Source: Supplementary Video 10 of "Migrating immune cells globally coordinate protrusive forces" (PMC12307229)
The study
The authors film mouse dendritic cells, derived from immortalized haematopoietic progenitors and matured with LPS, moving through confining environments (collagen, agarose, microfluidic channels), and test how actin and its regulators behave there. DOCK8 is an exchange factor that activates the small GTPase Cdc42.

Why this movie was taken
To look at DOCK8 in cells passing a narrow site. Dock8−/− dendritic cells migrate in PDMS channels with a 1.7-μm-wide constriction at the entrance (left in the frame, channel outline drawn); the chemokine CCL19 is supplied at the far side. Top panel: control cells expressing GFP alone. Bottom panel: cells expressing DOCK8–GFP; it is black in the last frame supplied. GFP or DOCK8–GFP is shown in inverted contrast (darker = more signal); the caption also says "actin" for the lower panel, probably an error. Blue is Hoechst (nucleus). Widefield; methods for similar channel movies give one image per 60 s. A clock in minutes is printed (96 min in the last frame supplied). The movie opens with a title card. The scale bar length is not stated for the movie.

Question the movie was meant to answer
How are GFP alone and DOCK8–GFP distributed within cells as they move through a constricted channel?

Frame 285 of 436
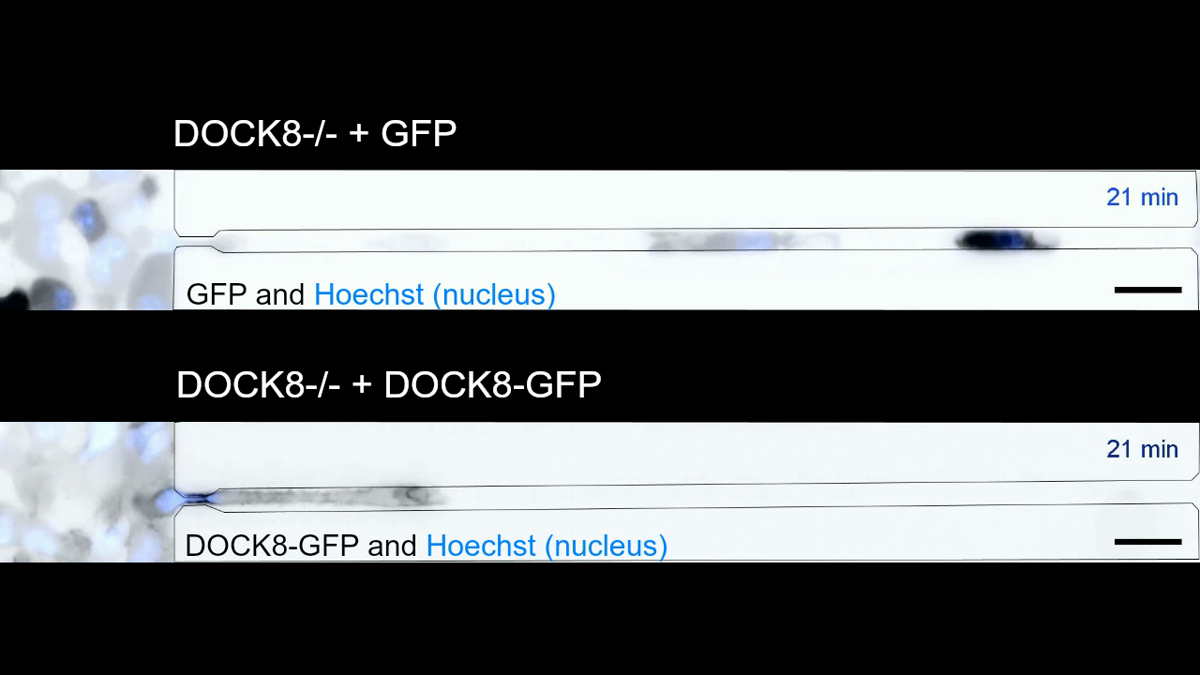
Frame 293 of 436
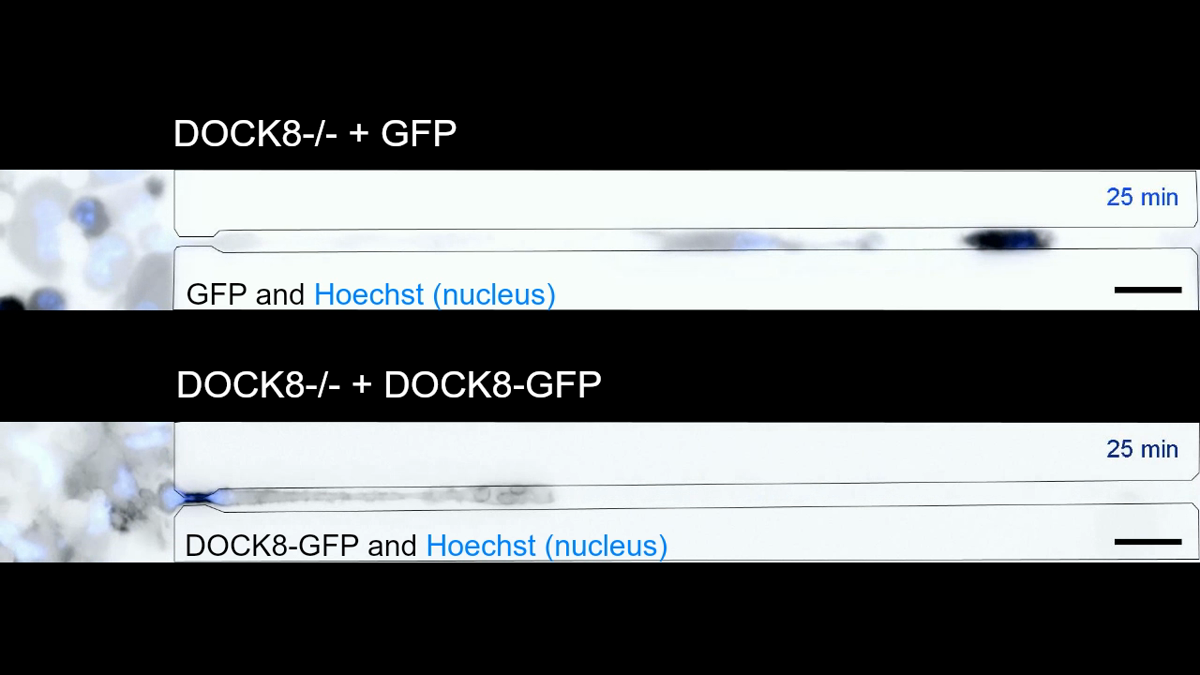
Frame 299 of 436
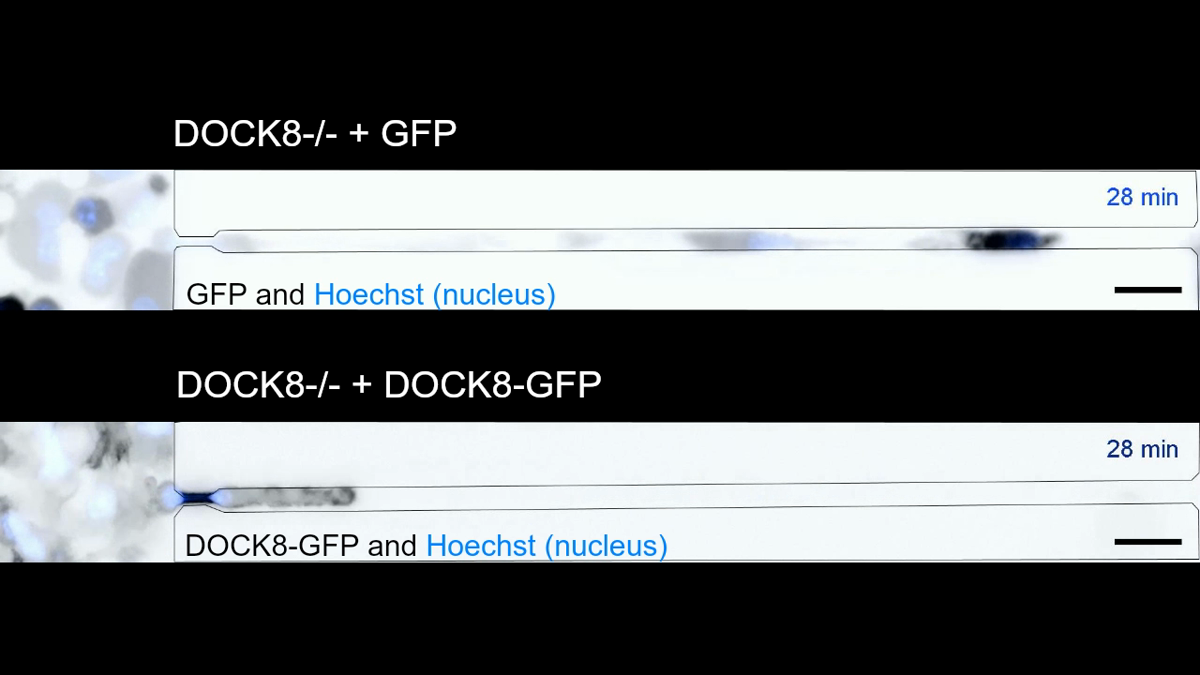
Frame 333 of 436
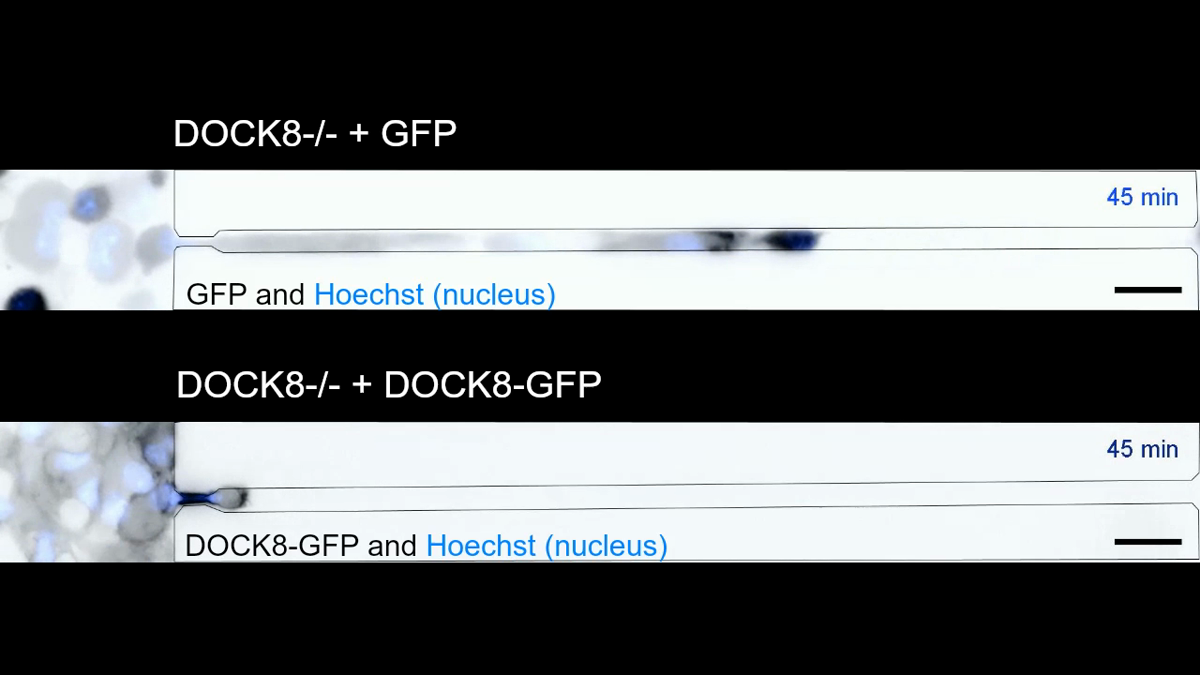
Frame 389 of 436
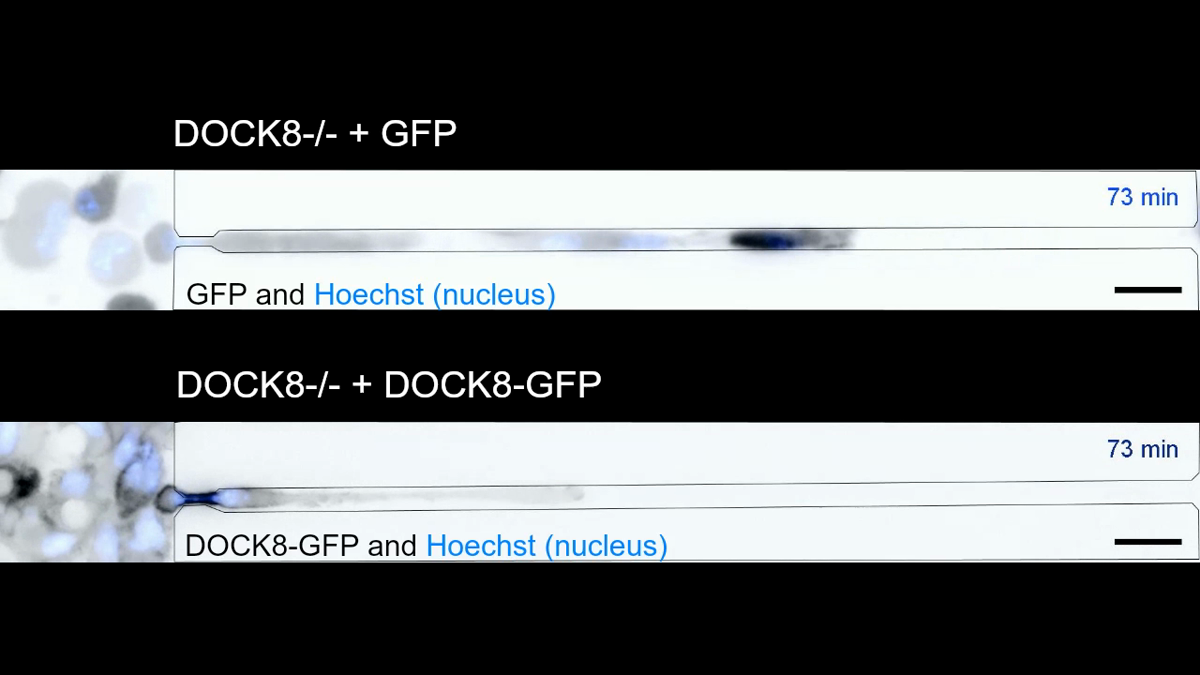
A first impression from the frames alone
DOCK8 stays at the nuclear waist for nearly an hour while the front collapses and regrows. Seen: the waist stays dense from about 21 to 77 min, while the front retracts to a stub by about 39 min and later grows into a long, DOCK8-poor process. Free GFP around a comparably wedged DOCK8-deficient nucleus stays weak in the gap. This separates a central, nucleus-associated DOCK8 pool from leading-edge activity in one cell. Together with the earlier loss before nuclear entry, it suggests (inference) that the wedged nucleus helps hold the pool.

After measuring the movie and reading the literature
DOCK8 persists in a narrow pore, nucleus or not
In the one DOCK8-labelled immune cell that this movie follows through a narrow pore, DOCK8 stayed concentrated in the pore for nearly an hour while the cell's front shrank and regrew, but it was similarly concentrated before the nucleus entered, so the movie does not show that the trapped nucleus holds it there.

What could not be tested. One DOCK8-GFP cell is shown, partly clipped to black, with no volume or membrane marker and no nuclear softening or enucleation. Cause is therefore untested; what follows separates what is seen from what is inferred.

What is seen. A Dock8-/- dendritic cell rescued with DOCK8-GFP pushes its nucleus into a 1.7-um pore at about 20 min and leaves at about 78-81 min. In between, DOCK8 in the pore is at least 150 grey levels in 55 of 57 images, while the front shrinks from 358 px at 26 min to 36 px at 50 min and regrows to 467 px by 77 min. The core observation holds, with corrections. The minimum is at 50 min, not 39. The waist rebuilds after 20 min and dips at 54 min. As the front retracted, its DOCK8 density rose nearly fourfold to match the pore, and only later faded; the regrown front is poor. Hoechst leakage does not explain the signal: nuclear lobes are pale in the GFP-bearing channel, and DOCK8 lies along the walls beside the nucleus. Free GFP is about half its channel level, in a weakly matched cell.

Why the interpretation is not supported. Before nuclear entry, with no Hoechst in the pore, DOCK8 was as dense (208 and 190, against 153-205 in the wedged phases), and it fell to 84 just as the nucleus entered. In Video 2, 2 of 2 LifeAct cells have pore actin above the channel before the nucleus. Fig. 3i shows a DOCK8-filled pore with the nucleus outside, and enucleated cells keep the actin pool. So a wedged nucleus is not required; that squeezing of the cell body is the cause is inference, about 65%.

What speaks against my reading. The pool nearly vanished at 12-13 min with no nucleus inside, yet never vanished while wedged. The nucleus takes up pore volume, so equal signal may mean higher concentration. The pool after 20 min may be a new one. In 1 of 2 LifeAct cells, enrichment over the channel was lost after nuclear entry. Earlier work ties actin around pore-bound nuclei to nuclear stiffness, and saw early pore actin only in cells that failed. A stabilising role for the nucleus stays open.

Known or new. DOCK8 in the pore is the movie's stated result, plotted for 53 cells; the front/central trade-off is the paper's model and only suggestive here, since minute-to-minute changes do not correlate. What is left is the time course around one wedged nucleus: a modest new case, seen once.

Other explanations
1. The wedged nucleus holds or boosts the pool (first reader). For: longest unbroken stretch is with the nucleus (57 images v 9 and 6); volume displacement as above; lamin A/C loss reduces pore actin in PMC4796365. Against: dense pool without the nucleus; pool fell as the nucleus entered; cytoplasts keep the actin pool. As a partial contributor about 25%; as a necessary cause below 5%.
2. Competing front and central pools (the paper's model; could hold alongside the above). For: waist and front length run opposite, rho -0.62 (blur -0.58; shift p=0.0 of only 51 shifts). Against: shift p=0.12 for the waist; minute-to-minute changes uncorrelated (0.11, -0.17); front DOCK8 density rises during retraction. One cell cannot decide.
3. Cortex or membrane crowding between two close walls. For: DOCK8 binds plasma-membrane PI(4,5)P2; no membrane marker. Against: wide-channel walls only faintly outlined. About 10%.
4. Hoechst bleed-through or compositing: below 3%.
5. Change of cell between 3 and 20 min: unlikely but open; the nucleus is not tracked through 15-18 min, and the before/during comparison rests on it being the same cell.

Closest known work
Nearest opened: PMC12307229 (source). Same: DOCK8 at the constriction, actin pool in cytoplasts, front/central trade-off. Left as new: only the time course of DOCK8 around one wedged nucleus.
PMC4796365 (opened): actin packs around the nucleus inside narrow pores and marks passage in dendritic cells; reduced by lamin A/C loss; 3-um beads substitute for the nucleus. Differs: actin and Arp2/3, not DOCK8; there, actin before nuclear entry was never seen in 88 passing cells, whereas this passing cell had early DOCK8.
PMC7893821 (opened in passages): DOCK8 binds PI(4,5)P2 at the plasma membrane; no pores.
PMC10617605 (abstract only): CDC-42, its exchange factor CGEF-1 and actin in nuclear passage in C. elegans.
PMC12889812 (abstract only, preprint): Cdc42/WASP central actin in confined zebrafish neutrophils.
T-cell work by the Mandl laboratory named in the peer review file was not found by search and not read.

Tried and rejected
Hoechst bleed-through: rejected. Front-waist coupling: level correlation present, but no minute-to-minute coupling and shift p=0.12. LifeAct cells in Video 2: cell B 242 before the nucleus, 201-202 with it, but pore/channel falls to 1.0-1.1; cell A weaker, 106 before and 81 with the nucleus (ratio 2.4 and 2.0). First crops missed the channel and a first LifeAct window lay on the loading side: numbers discarded and redone. Late front lengths in a check break up because the front is faint; a check lengths used. The blur beside the pore is only a proxy and may include out-of-focus neighbours.

